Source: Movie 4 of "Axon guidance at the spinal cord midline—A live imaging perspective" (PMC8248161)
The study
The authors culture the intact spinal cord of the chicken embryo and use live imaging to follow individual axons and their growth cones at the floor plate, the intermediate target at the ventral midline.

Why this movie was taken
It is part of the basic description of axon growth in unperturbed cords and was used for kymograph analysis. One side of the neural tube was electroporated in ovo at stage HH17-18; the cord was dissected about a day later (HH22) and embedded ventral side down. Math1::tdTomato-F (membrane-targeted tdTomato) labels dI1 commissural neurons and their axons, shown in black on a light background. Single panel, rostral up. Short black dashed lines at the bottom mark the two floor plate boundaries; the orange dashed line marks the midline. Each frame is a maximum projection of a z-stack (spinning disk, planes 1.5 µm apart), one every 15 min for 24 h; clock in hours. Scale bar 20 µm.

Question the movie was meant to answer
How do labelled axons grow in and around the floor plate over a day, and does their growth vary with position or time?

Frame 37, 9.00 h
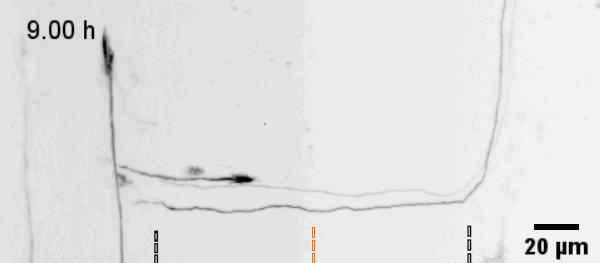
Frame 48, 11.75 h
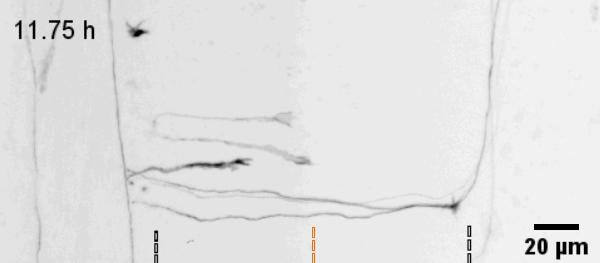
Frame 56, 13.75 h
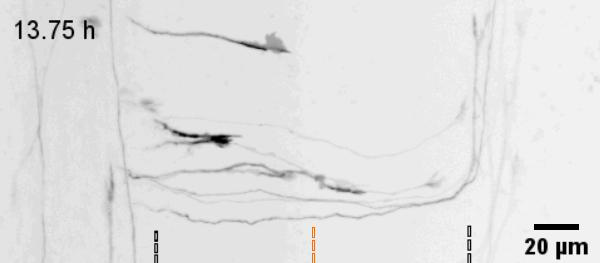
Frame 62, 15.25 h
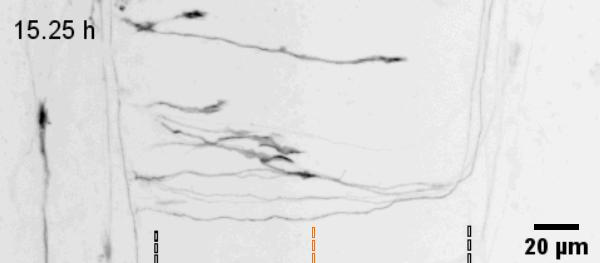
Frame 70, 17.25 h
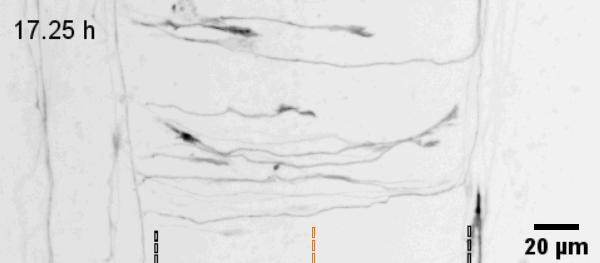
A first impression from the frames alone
An axon bends rostrally well before reaching the exit border. Seen: this axon dips, then curves smoothly rostrally 30-35 µm before the marked border, with no labelled shaft ahead on that path. Established: chick dI1 axons normally turn rostrally at the contralateral border. Inference: longitudinal cues may be readable inside the floor plate, or unlabelled axons steered it. Inward drift of the tissue makes the true border somewhat closer than the mark, but probably does not account for the whole distance.

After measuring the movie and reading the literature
Some axons start their rostral turn early
In unperturbed chick spinal cord, 4 of 8 hand-picked crossing axons began tilting toward the head at least 25 micrometres before the marked far edge of the floor plate, while the others turned nearer the edge; why they differ is untested.

What cannot be tested comes first. Movie 4 has no direct floor plate marker, no label on other axons and no perturbation, so the cause of the bend and the exact border remain open.

The bend itself is real. The rostral axon of the former pair drifts slightly caudally past the midline, levels off, and its growth cone climbs rostrally from frame 53 to 57. In frame 54, just after the bend was made, the heading exceeds 10 degrees from 27 µm before the mark and 20 degrees from 23 µm; later frames give up to 34 µm. The first axon in the same field reaches 10 degrees only 3 µm from the mark. The tip moved 47 pixels rostrally while the shaft at the bend moved at most 6, although the distal shaft then shifted 7-9 pixels. Tissue creep of about 0-10 µm leaves 17-27 µm for the frame 54 value.

How common is it? I traced 8 axons, chosen by eye. Four tilt above 10 degrees from at least 25 µm; three pass 20 degrees by 20 µm, and all three are in Movie 4. Movie 2, apparently another cord, gives only one of four, with a shallow tilt that steepens at 10-14 µm; its other three begin at 15, 7 and 4 µm. Pooled angles in Movie 4 are uneven. In Movie 1 the all-axon channel tilts by 5-11 degrees at 50-20 µm before the mark, the labelled dI1 axons less. Movie 5 showed none by eye and Movie 9 could not be scored. So this is some axons, not a population rule.

Two causes fit: cues read inside the floor plate, and contact with unlabelled tilted axons, which Movie 1 shows are plentiful.

The source paper ties Movie 4 to Fig. 7c,d and does not report bend position in the text read; its diagrams show a straight crossing and a turn at the exit. Fig. 6b, fixed in vivo tissue, shows axons sloping rostrally before the mark by eye. Figs 9-12 were not opened.

The nearest paper opened scored early turns in 11% of control axons in chick open-books, rising to 19% without SlitC response. Shisa2 knockdown in rodents also causes precocious turning. What remains new is a distance in an intact, unperturbed cord: a small new case of a known kind.

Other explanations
1) Contact with unlabelled, already tilted axons, about 0.4 as main cause. For: such fibres fill this zone in Movie 1; later axons turn faster, which the authors link to earlier axons. Against: not visible in Movie 4; in Movie 2 an early bend occurs beside a sharply turning neighbour. 2) Longitudinal cues read inside the floor plate, about 0.35. For: published premature turns. Against: no perturbation here; half the traced axons turn near the edge. 3) Moved or misplaced border: explains up to about 10 µm; about 0.15 as the whole cause because the border is not marked directly. 4) Passive bowing or shaft straightening, about 0.07: the tip path itself bends, but the distal shaft later moved 7-9 px. 5) Projection of a U-shaped commissure, about 0.03: z-projection cannot create rostral displacement but can foreshorten distance near the edge.

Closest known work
PMC7775108 (opened), nearest: chick open-book time-lapse, early turns (scored as premature turning/turning back) in 11% of PlxnA1-WT control axons against 19% with the SlitC-insensitive receptor; mouse premature turns 5% against 27%. Same: turning inside the floor plate in controls, live. Differs: open-book, receptor-expressing axons, no bend distance in the passages read. Left as new: an intact cord with membrane label only, and a distance. PMC5779225 (opened): Shisa2 knockdown causes precocious anterior turning, rodent. PMC3639936 (opened): chick dI1 axons described as turning sharply after crossing. PMC8248161: source, opened. PMC3507651 and PMC10617602: abstracts only.

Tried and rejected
Border drift as the full explanation: too small on available evidence. A trend from sharp early exits to early bends later: suggested in Movie 4, not general, because Movie 2 has both kinds at 5-7 h. A population-wide early turn: not claimed; Movie 1's labelled dI1 channel is weaker than the all-axon channel (-1.7 to +6.7 against +5 to +11 degrees at -50 to -20 µm), and Movie 4 pooled angles are uneven. Movie 9 not scorable. Minimal-path tracing jumped to another shaft for frame 57 and ipsilaterally in frames 55-56; those parts were dropped. The frame 69-71 traces cross neighbours near 40 µm, so the 67 and 48 µm onsets there are not used. Drift was not measured in Movie 2. A check failed on an import.

